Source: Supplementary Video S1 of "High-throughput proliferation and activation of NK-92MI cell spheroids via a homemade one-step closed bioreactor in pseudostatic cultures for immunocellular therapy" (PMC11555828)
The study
The authors grow the human natural killer cell line NK-92MI in a homemade closed bioreactor with brief periodic rotation, expose the cells to IL-15 or IL-18, and test their growth, gene expression and activity against cancer cells.

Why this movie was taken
It accompanies the cytotoxicity assay. NK-92MI cells from the bioreactor are cocultured with target cells of the human erythroleukemic line K562, at 50,000 of each in the assay. K562 cells were preloaded with calcein AM (green, channel labelled GFP), a dye kept inside cells with intact membranes and released when they lyse. No stain is described for the NK-92MI cells, so they should appear only in the grey transmitted-light (DIC) image. Single merged panel, LSM-900 confocal microscope; the printed clock runs from 0 to about 243 min over 102 frames, roughly 2.4 min apart. Scale bar 50 µm. Which cytokine, if any, the NK-92MI cells in this movie received is not stated with the file.

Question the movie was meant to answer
How do the NK-92MI cells and the labelled K562 cells behave over about 4 h together, and does the green signal of the target cells change?

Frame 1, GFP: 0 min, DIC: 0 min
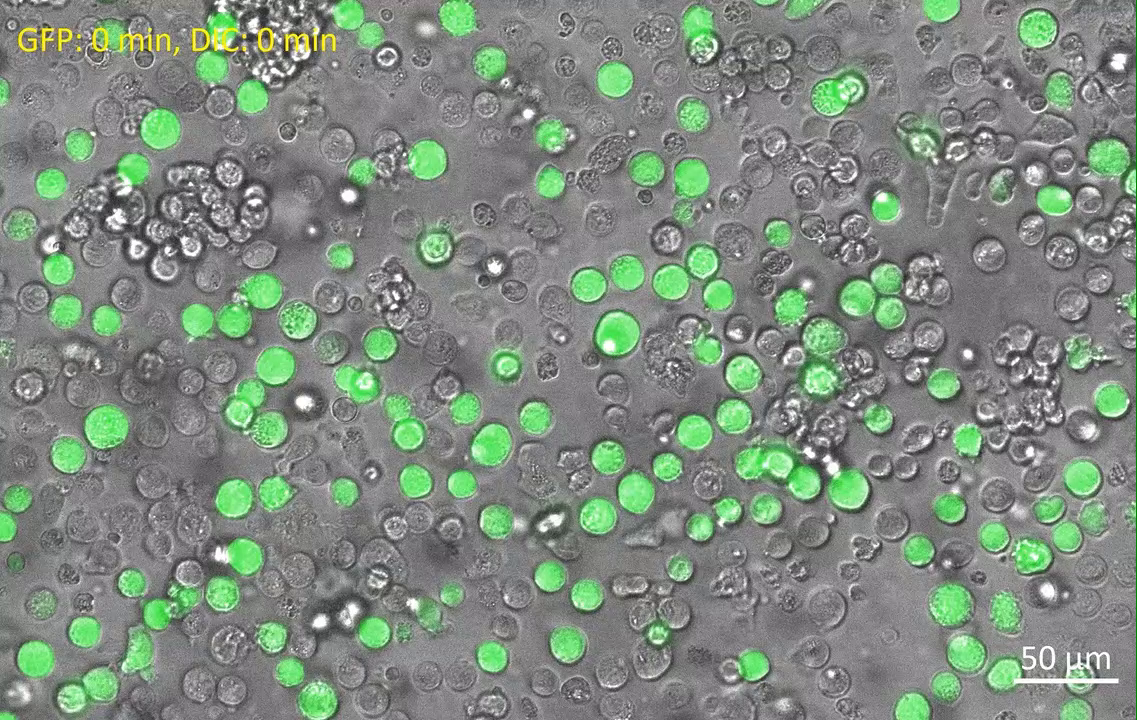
Two human lines share this culture: NK-92MI killers, which are engineered to make their own IL-2, and K562 leukaemia targets. K562 cells carry almost no MHC class I, so they give NK cells little inhibitory signal, while their ligands engage activating receptors such as NKG2D and NKp30. In NK cells generally, a firm contact becomes an immune synapse, lytic granules move to it, and perforin lets granzymes into the target, which dies by apoptosis, lysis or both. Esterases in living K562 cells have trapped calcein in the cytosol, so abrupt loss from a cell would report membrane failure; slow dimming could also be leakage or bleaching.

At the start most labelled targets are intact: they are round, filled with calcein and mostly single. Unlabelled cells, presumably largely NK-92MI, lie scattered or in tight clumps, as NK-92 lines typically grow, and a few are elongated with a tail, suggesting polarised, crawling cells. Some targets already touch unlabelled cells or clumps, but contact alone does not show a synapse. A few targets are dim, patchy or irregular, so uneven loading or early damage is possible. Some large, pale unlabelled cells could be K562 that loaded poorly or already lysed, so lack of calcein does not prove NK identity.

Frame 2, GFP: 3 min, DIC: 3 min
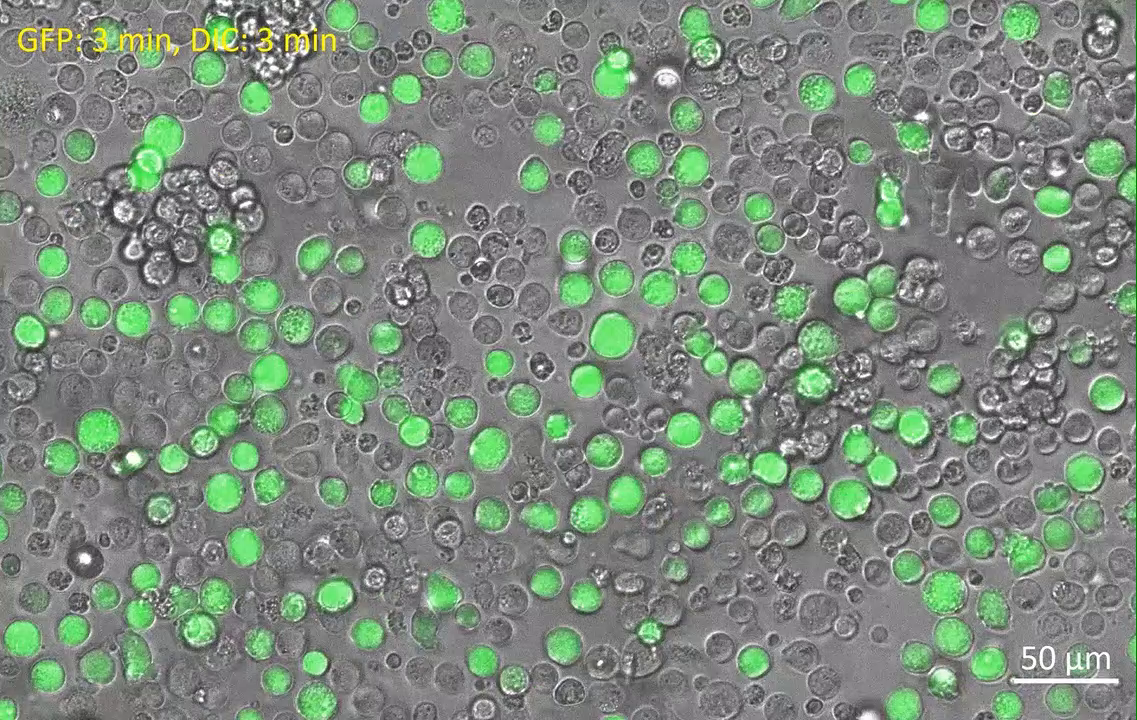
Both cell types are still settling onto the floor of the dish, so the first change is one of encounter rather than killing. In three minutes more K562 and unlabelled cells have come into the focal layer, filling gaps between cells that mostly held their places, while many of the blurred, refractile bodies, probably cells still sinking, have gone. This is far too fast for division, so the extra calcein-filled cells are arrivals, and early target counts cannot be read as survival.

Settling brings killers and targets together passively: labelled K562 cells now sit against the edge of the large unlabelled clump on the left, where some were absent before. Whether synapses form there cannot be told yet. Most targets that can be followed remain round and keep their calcein, so there is no clear wave of membrane failure. Small brightness differences may simply reflect cells changing height in a thin optical section.

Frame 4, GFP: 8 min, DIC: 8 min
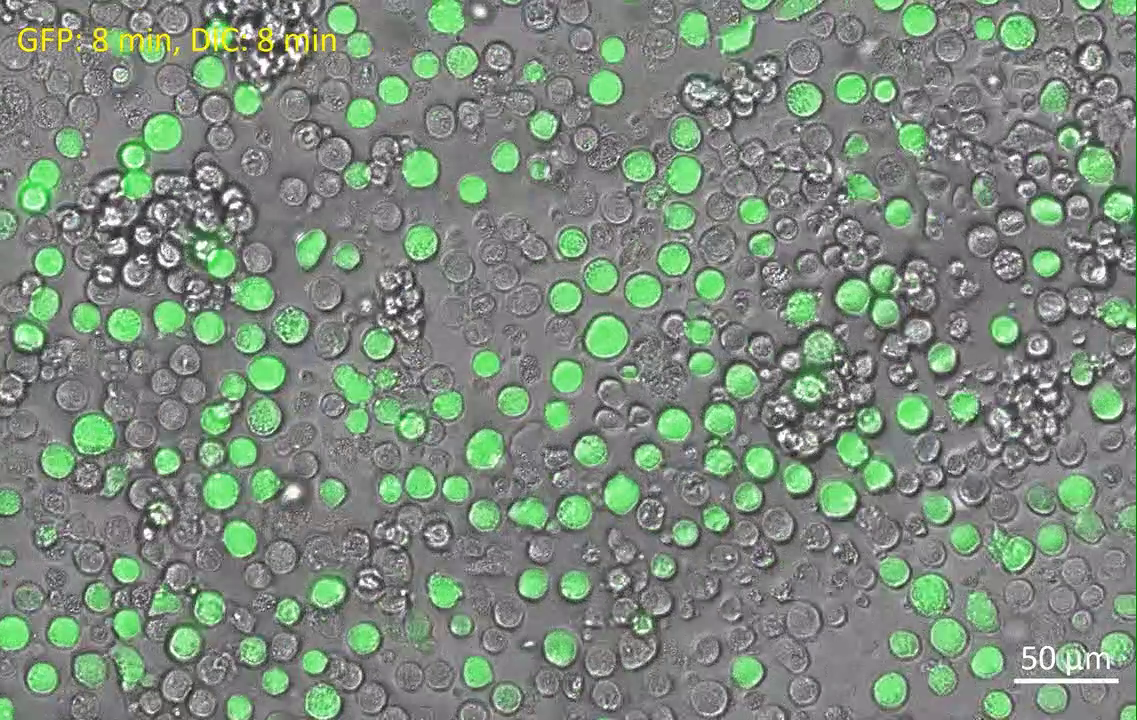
Settling continues, and the unlabelled cells, presumably mostly NK-92MI, are now more clearly gathered in clumps. A new knot has landed in the upper right-centre, while the large clump right of centre shows more refractile cells packed around a calcein-filled K562 cell. Sinking aggregates and adhesion between NK cells could both contribute; a few minutes is enough for either, but growth by division is not. The slight focus shift, seen as darker cell rims, may also make clumps look denser.

The K562 cell in that clump is uneven in outline yet still bright, so close contact has not breached its membrane. Most neighbouring targets also stay round and filled, which fits an early phase in which NK cells generally must still form a synapse and deliver granules. A small calcein-bearing body appeared by 5 min beside an already granular, unlabelled mass and persists. It may be a target fragment or debris that settled there; no parent cell was seen breaking up.

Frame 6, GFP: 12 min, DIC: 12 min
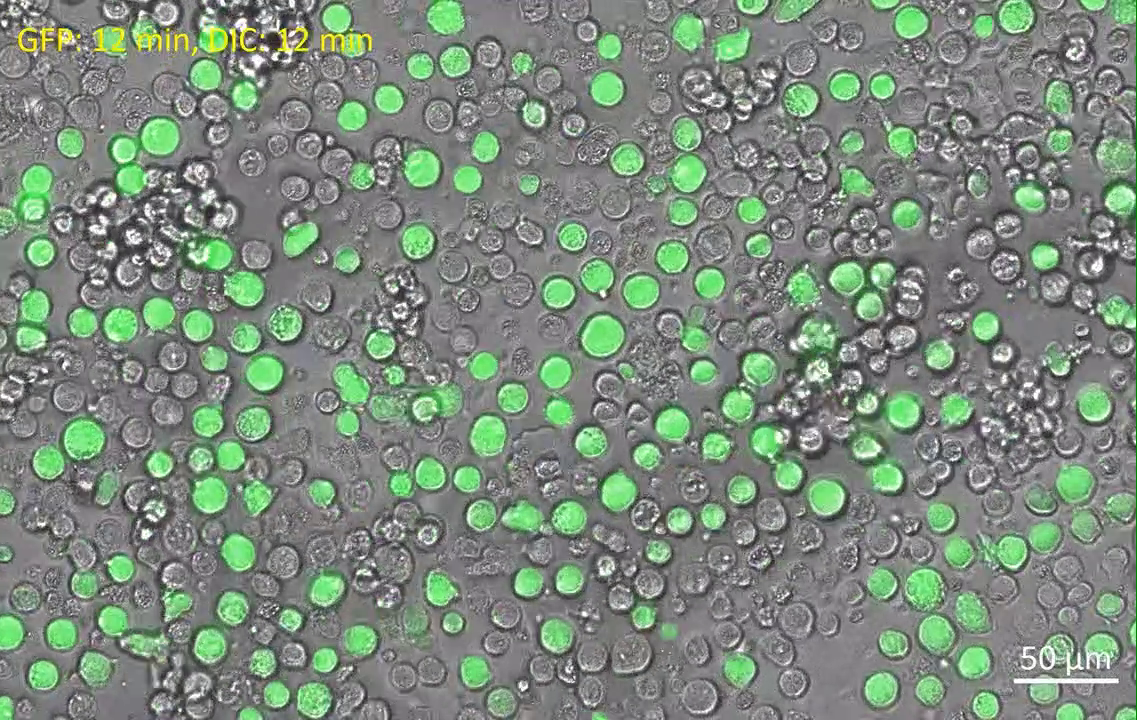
At least one K562 cell is probably losing membrane integrity, while most targets stay round and filled. Near the right edge, a large target with a bumpy outline was still bright at 10 min but has lost about four-fifths of its calcein signal by 12 min, leaving a dim, grainy body. That pace fits calcein escaping from a damaged, blebbing cell, though the target also moved and may have changed height. A shrunken target close to it, and another lower down that trails small beads, both keep their dye, so shrinking or shedding fragments does not by itself mean rupture. No killer was seen attacking the dimming cell, so pre-existing damage remains possible.

In the clump right of centre, the unlabelled cells have loosened and rearranged, probably through NK-cell crawling and shifting adhesions. The targets held there have become patchy and refractile, so the earlier intact reading is now less secure; overlapping cells could contribute. Three bright K562 cells beside the clump keep their dye, showing that proximity to presumed killers is not yet enough for lysis.

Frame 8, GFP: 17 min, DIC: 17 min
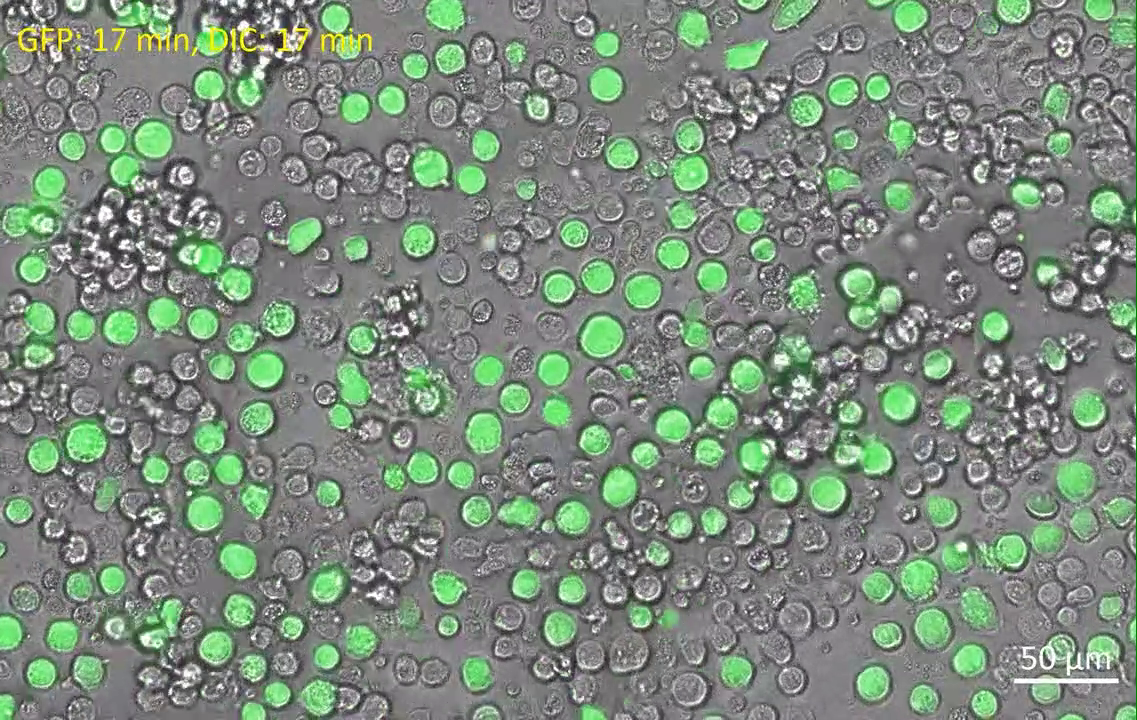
At least one K562 cell has now lost its membrane barrier. The large, bumpy target near the right edge, already dim at 12 min, was almost empty of calcein by 15 min and is a grainy, unlabelled body at 17 min. Because its corpse stays visible, dye escape explains this better than the cell drifting out of focus, and it confirms that some unlabelled cells are spent targets. No killer was seen delivering the hit, so damage from before the movie remains possible. In the lower left, a round target that was full at 15 min has lost most of its signal at 17 min; a refractile body hovers at its place, so rupture or lifting could explain this one.

Another K562 cell, above the right-centre clump, is ragged and ringed by beads yet keeps most of its calcein. This fits apoptotic blebbing, in which the cortex contracts before the membrane ruptures.

Unlabelled cells have gathered into tighter knots in the lower centre, probably by NK-cell adhesion and crawling. Most targets, including the three beside the right-centre clump, remain filled.

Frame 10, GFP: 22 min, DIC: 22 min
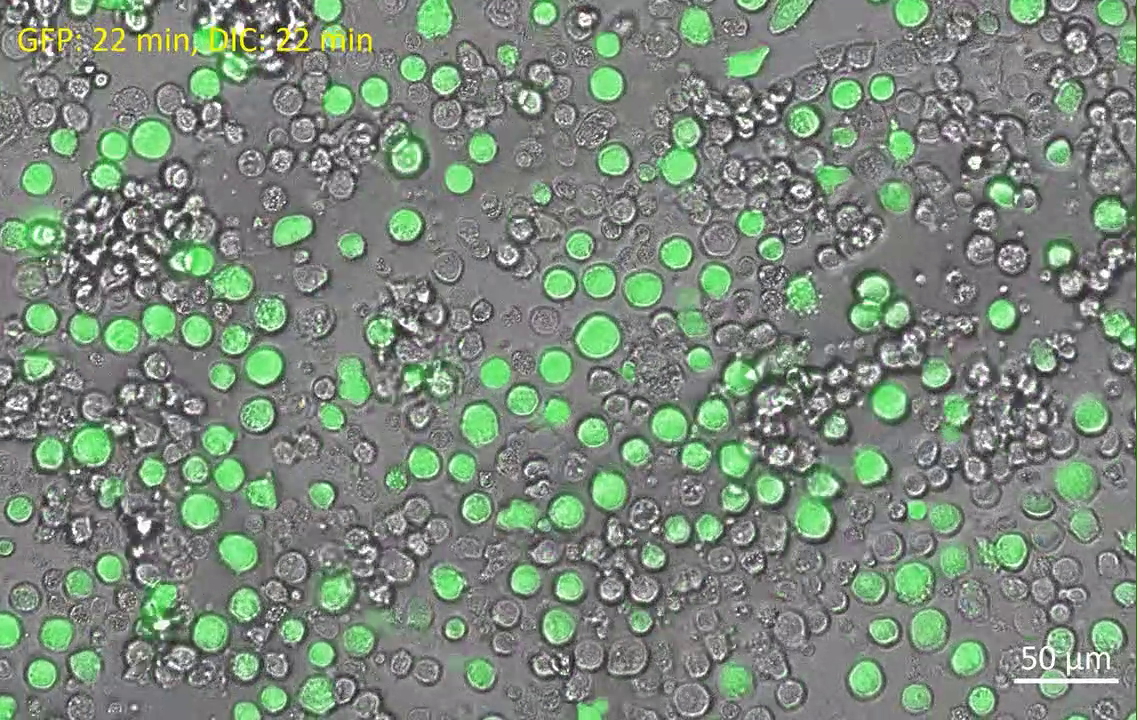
Membrane failure is now reaching more individual K562 cells. Just above centre, a target that was evenly filled at 17 min became faint and grainy by 20 min, leaving a nearly empty body at 22 min while its neighbours stayed bright. At lower right, one filled target became a pale, rounded body between 17 and 20 min, and a bumpy one turned dim and grainy, mostly between 20 and 22 min. Such loss in one or two frames fits calcein escaping through a ruptured membrane rather than bleaching, which should dim the population together. Unlabelled cells lie near the first, so perforin-mediated killing is plausible, but no delivery of the hit is visible.

Calcein patches in the right-centre clump have faded too, though rearranging, overlapping cells make leakage hard to separate from movement. Beside the next clump to the right, a K562 cell has shrunk and become patchy, probably through damage. The beaded K562 cell still retains dye, so blebbing has not yet led to rupture, and most targets, including the neighbouring trio, remain intact. In the upper left, unlabelled cells have gathered against a large target, which now looks refractile as if raised off the floor.

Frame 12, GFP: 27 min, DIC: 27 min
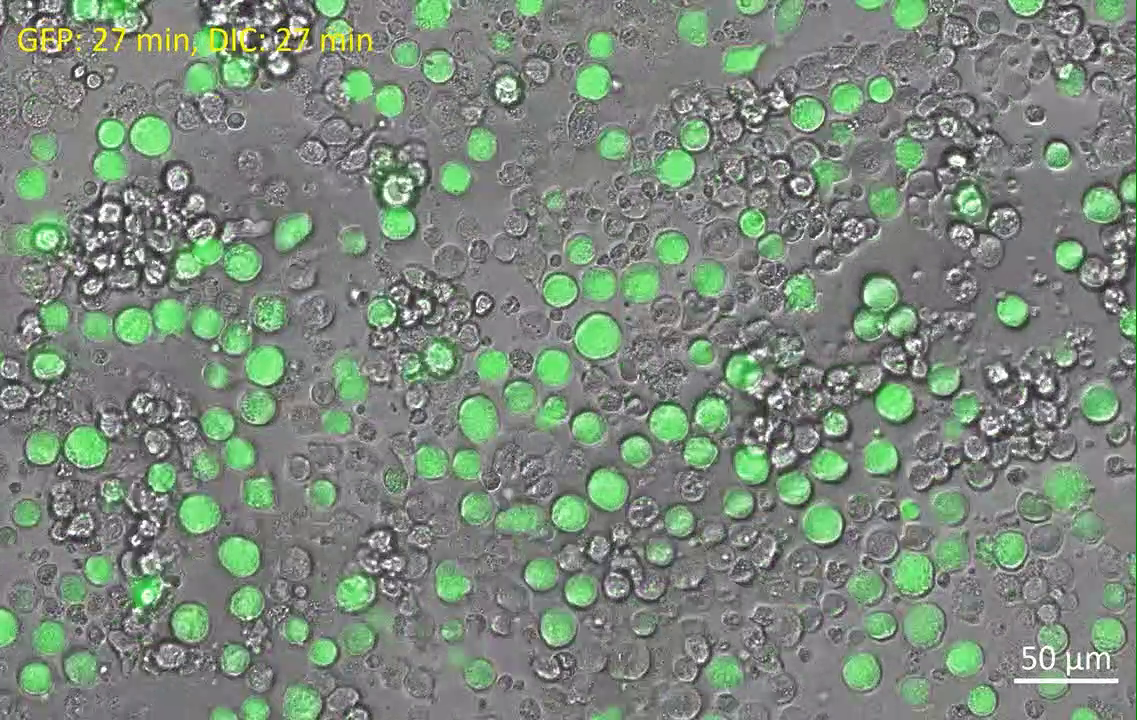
Another K562 cell ruptures while killer-target contacts rearrange around it. Just above and to the left of the right-centre clump, a target that still held calcein at 22 min was a pale, grainy body by 24 min, lying in place beside bright neighbours. Unlabelled cells adjoin it on both sides, so an NK-92MI hit is plausible, but none is visible.

Beside the large left clump, an unlabelled cell put out a thin process by 24 min and is stretched toward an oval K562 cell at 27 min. Its polarised shape suggests a crawling NK-92MI cell, though no contact or synapse is evident. In the small upper-left group, unlabelled cells have packed further around the raised K562 cell, probably by crawling and adhesion. That target shows a pale, refractile centre inside a calcein-bearing rim, which could mean damage, overlapping cells or simply its height.

Many smaller targets dimmed and blurred together by 27 min while large ones stayed bright and clump cells sharpened. This fits a focal plane that has moved upward rather than simultaneous membrane rupture, so modest fading here should not be counted as killing. The beaded K562 cell and the right-centre trio still hold dye, so apparent apoptotic blebbing can precede leakage by at least ten minutes here.

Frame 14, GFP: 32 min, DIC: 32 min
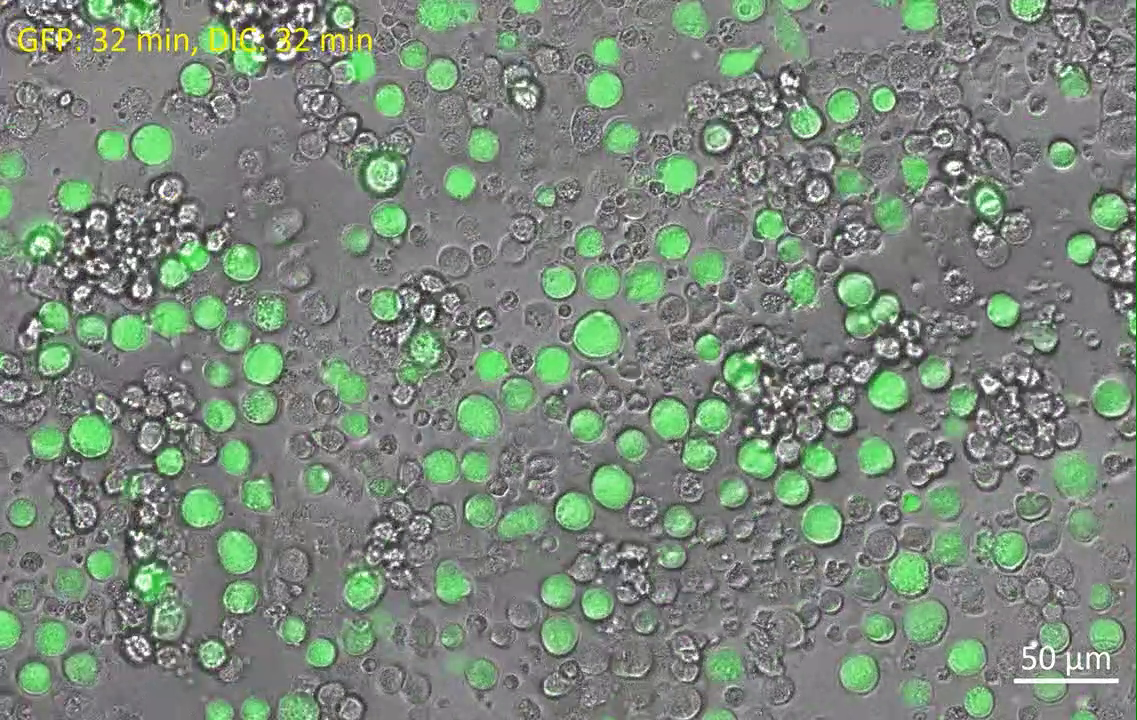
Membrane failure has claimed a K562 cell beside the large left clump, the oval target an unlabelled cell was reaching toward at 27 min. It was still filled at 29 min, when the reaching process was no longer evident, and by 32 min a pale oval body lay in its place with almost no calcein. Neighbours at the same level stayed bright, so rupture explains this better than bleaching or defocus. A brief NK-92MI hit before detachment is possible, but I could not see a contact, so the link is circumstantial.

Another target, at the edge of the clump below, was patchy at 27 min and by 32 min is a narrow calcein-bearing strip squeezed between unlabelled cells. It lies against presumed killers, so injury is plausible, but cells that shifted over it would also hide its dye.

In the small upper-left group, unlabelled cells have shifted to the upper side of the raised target and still touch it. The target holds calcein; this encounter has not yet caused rupture. The beaded K562 cell and most others also remain filled, so loss is still cell by cell.

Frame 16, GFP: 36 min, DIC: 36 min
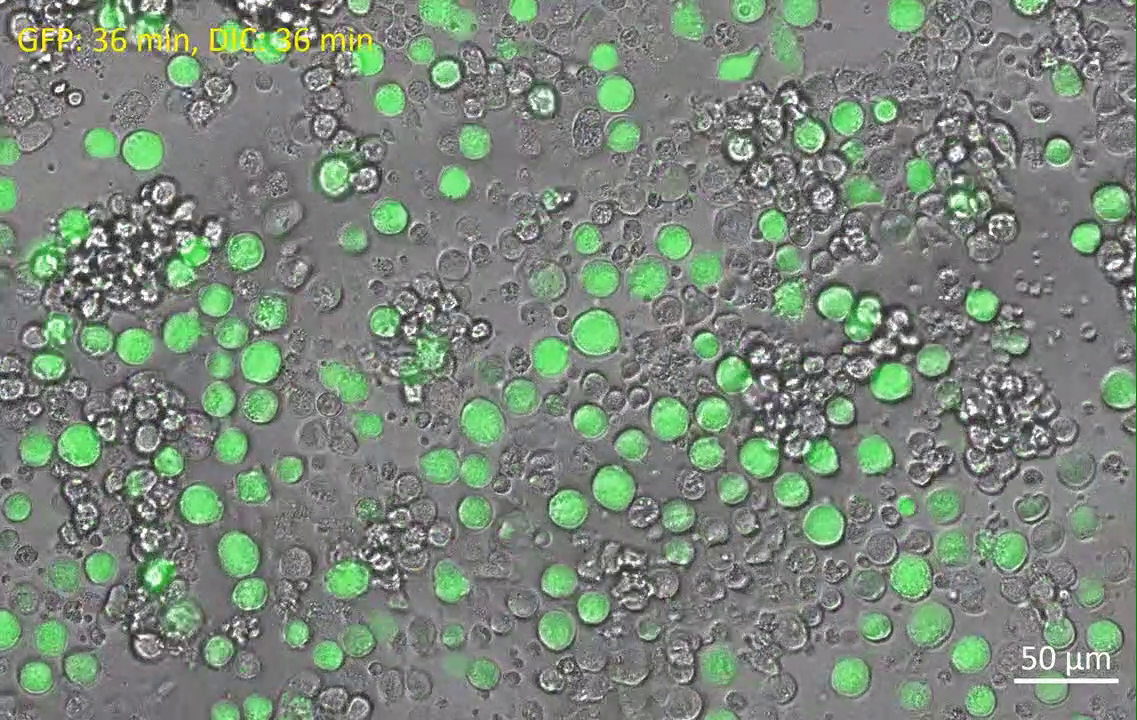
Several K562 cells have lost their membrane barrier almost together. In the loose central group, two round targets were still filled at 34 min, but by 36 min one is faint and grainy and the other, to its lower left, is almost unlabelled. Close neighbours remain bright, which argues against bleaching or a general focus shift. Contact with killers is not obvious, so damage delivered earlier is possible. Near the right edge, a large target that was blurred but well filled at 32 min is a pale body by 34 min, having lost about three-quarters of its signal in one step; its outline stayed in place, so rupture fits here too.

Below the large left clump, a rounded K562 cell beside an unlabelled cell has become narrow and patchy while keeping dye. This fits cortical contraction during early apoptosis, possibly after an NK-cell hit.

The raised upper-left target has shifted with unlabelled cells still beside it, suggesting adhesion, and now looks more evenly filled. Its pale centre was therefore probably an effect of its height or an overlapping cell. The beaded target still retains calcein.

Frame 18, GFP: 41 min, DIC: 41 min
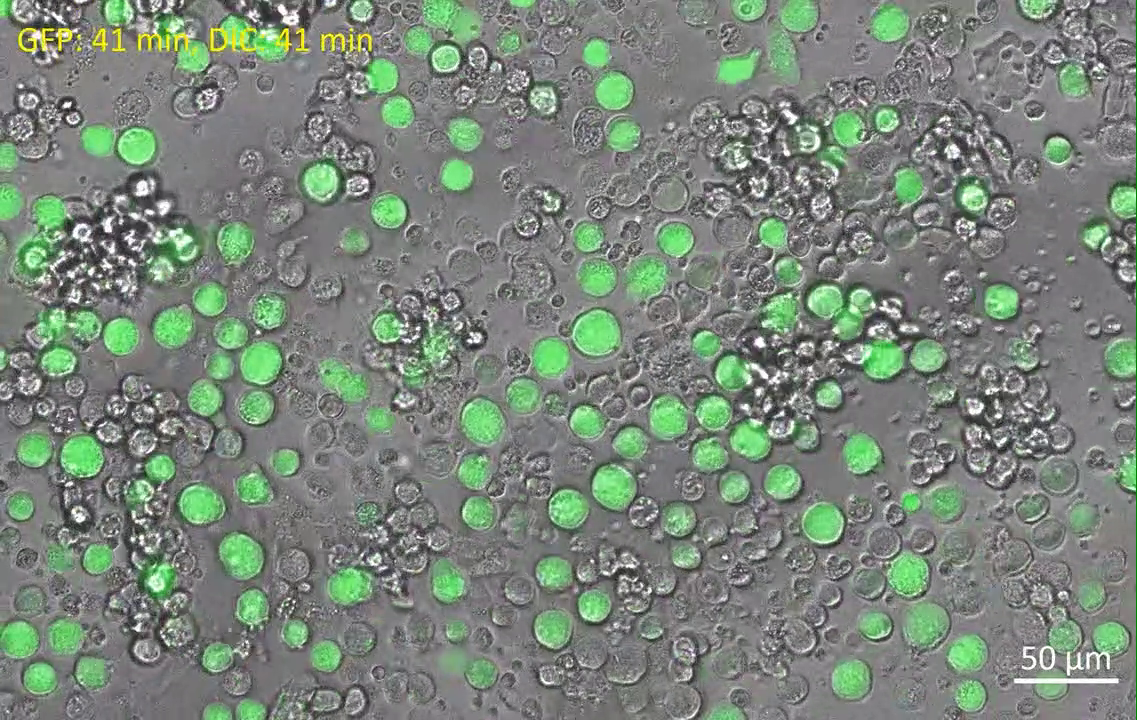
K562 membrane failure is spreading cell by cell, now more convincingly where targets touch unlabelled cells. At the lower edge of the right-centre clump, a target still filled at 39 min is pale by 41 min, while labelled cells on either side stay bright. Loss within one frame fits rupture, probably after a perforin hit by NK-92MI cells in the clump, though no granule release can be seen. An irregular target beside the upper-right clump empties over the same step. At lower right, a granular K562 cell loses most of its calcein by 39 min and its neighbour follows by 41 min, so their damage reached rupture separately.

The right-centre clump and the smaller group beside it have drawn together, probably through crawling and cell adhesion. This brings the bright trio and the beaded target closer to more presumed killers; all still retain dye. Near the right edge, another K562 cell now abuts unlabelled cells and has become compact and irregular, consistent with deformation or early injury, but it has not leaked.

